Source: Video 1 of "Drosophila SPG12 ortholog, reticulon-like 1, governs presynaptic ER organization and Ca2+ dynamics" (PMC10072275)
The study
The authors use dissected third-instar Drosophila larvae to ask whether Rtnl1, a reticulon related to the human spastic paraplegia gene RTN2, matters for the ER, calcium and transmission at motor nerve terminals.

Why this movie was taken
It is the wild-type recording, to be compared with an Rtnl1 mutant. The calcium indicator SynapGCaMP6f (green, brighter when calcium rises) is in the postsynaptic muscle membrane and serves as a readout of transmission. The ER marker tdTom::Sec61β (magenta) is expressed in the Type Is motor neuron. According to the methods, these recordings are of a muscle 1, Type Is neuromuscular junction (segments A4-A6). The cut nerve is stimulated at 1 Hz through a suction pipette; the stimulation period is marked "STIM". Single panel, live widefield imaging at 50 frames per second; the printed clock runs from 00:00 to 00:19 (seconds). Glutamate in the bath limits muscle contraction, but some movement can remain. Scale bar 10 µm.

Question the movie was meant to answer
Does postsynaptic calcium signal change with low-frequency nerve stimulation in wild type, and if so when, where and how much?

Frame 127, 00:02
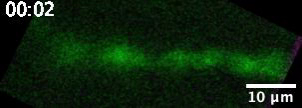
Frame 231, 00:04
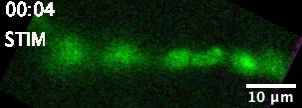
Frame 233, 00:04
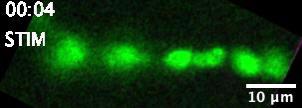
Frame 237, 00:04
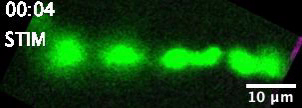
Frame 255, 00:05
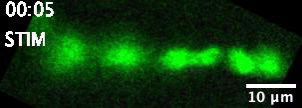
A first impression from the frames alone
Local spots last about half a second or longer and recur, more like bouts than single quanta. Frames: compact spots appear without STIM, for example in frames 86, 457, 571, 713-742, 827, 884 and 941. Many stay bright for 0.5-0.9 s, and some return in the same bouton within a second. Knowledge: the notes cite a single-vesicle decay near 0.1 s for this sensor, so one fusion should end sooner. Inference: repeated fusions may cluster in time at single sites, or some patches may clear calcium slowly. The background does not predict bouts of release in wild type at rest.

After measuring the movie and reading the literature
Long synaptic spots: slow signals, sometimes overlapping
The long-lasting bright spots at this resting fly nerve-muscle junction are real, but calcium signals in this recording are slow enough for one release to last half a second, and the longer spots fit two overlapping releases that were no more clustered in time than chance in the two wild-type recordings examined.

What could not be tested comes first. There is no tetrodotoxin, electrophysiology, raw data or static marker, so the number of vesicles per rise and the mechanism are untested, and same-site gaps below 0.4 s are masked.

The spots are real. After registration, compact rises appear at or near all the listed frames, 20-88 grey levels above surroundings against noise of about 2. Fifty-eight were detected, 79% lasting 0.5 s or more, before and after stimulation. Only frame 449 is affected by clipping.

A half-second spot does not need several fusions. The expected decay of about 0.1 s comes from a different recording. Here the evoked response peaks in 0.24 s, is 0.60 s wide and decays with a time constant of 0.49 s; the simplest spots are 0.44-0.48 s wide. Ice-cold saline, diffusion and defocus are plausible causes (inference).

Longer spots do seem compound. Two onsets fit better than one in 12 of 13 events, and better than one slowed-down response in the same 12. This favours the first reader. In five of the 12 the gap is under 0.3 s and template mismatch may contribute; in six it is 0.32-0.96 s with a clear misfit to one. Tested against a simulated single site, the second rise is displaced in 4 of 7 events (frames 89, 603, 727, 819; uncorrected, 727 marginal). The other three fit one site, including a visible doublet at frames 669 and 685, but for two of them the test could not resolve a shift.

Are these bouts? In the main movie, 7 same-site pairs lay 0.4-1.5 s apart, against 7.5 expected from shuffling; the wild-type mini movie gave 81 against 75. Neighbouring sites did not fire together more than chance in any of four movies. Power is 86% if 30% of events had a partner but 35% at 10%. Against this reading, both mutant movies show nominal same-site clustering (p = 0.002 and 0.03), and published rates per synapse are low, so chance repeats require that a 0.7 µm site pools several active zones.

The source paper counts such spots as minis; Figures S7D and S8 show their broad time course without measuring it. Sub-second runs and neighbour clusters are already described at resting wild-type Ib junctions. Nothing here is established as new: the claim covers one wild-type recording examined closely and a second for recurrence.

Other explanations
1) True bouts of repeated fusion at single sites, more often than chance: about 22%. For: 3 of 7 tested compound events fit one site, f669/685 shows two peaks 0.36 s apart, f915-955 stays put, two onsets fit better in 12 of 13. Against: no excess in 2 of 2 WT movies at 0.4-1.5 s, with limited power; shorter gaps untested. 2) Locally slow calcium clearance, no extra release: about 6%. A single stretched kernel loses to two onsets in 12 of 13 events (BIC difference 10-50); the f923 plateau is the best remaining candidate (difference 13). 3) Movement or focus: about 5%; may explain the broad left-bouton signal (x65, f800-910). Compact spots brighten while neighbours do not and persist after registration. 4) Saturation: excluded except at f449. 5) Compression smearing: about 2%; evoked rises reach near-clipping in about 4 kept frames.

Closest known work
Nearest: PMC12034645 (opened), Astacio & Bykhovskaia 2025: at resting WT Ib boutons, optical minis at single active zones show an excess of intervals of 1 s or less, sub-second runs of two or three events, and clusters of neighbouring zones within 1.5 µm. Same: sub-second repeats at one site and at neighbours. Differs: muscles 6/7 Ib, GCaMP5, minutes of data with statistics; here Is on muscle 1, about 17 s, no excess detected. What is left as new: nothing established; only whether Is boutons show such runs. PMC9846329 (passages, 28): review, hot spots and closely spaced fusions at single zones. PMC12224541 (passages, 24): SynapGCaMP6f quantal rise 21 ms, decay 99 ms; signals here are several times slower. PMC8752601 (passages, 23): SynapGCaMP6f quantal mapping; maximal spontaneous rate per synapse below 0.07 Hz, and calcium diffusion blurs nearby synapses. That low rate counts against frequent chance repeats at one active zone, unless each 0.7 µm site here pools several. PMC10030884: search listing only.

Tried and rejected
Contour-based events merged neighbours; replaced by local maxima. A fast-rise exponential kernel favoured two kernels almost everywhere, so the measured evoked template was used; it still favours two in 12 of 13. 1 µm evoked ROIs clipped. First V3 rates included an edge and drift; redone. My first report counted seven clear compound events; f845 fits one kernel nearly at noise level with a very weak first onset (residual/noise 1.40), so six are kept. Increment-map distances could be biased by decay of the first spot; a single-site null was added, which kept 4 of 7 displacements, and left f697 and f923 undetermined (null 95% about 2 µm).

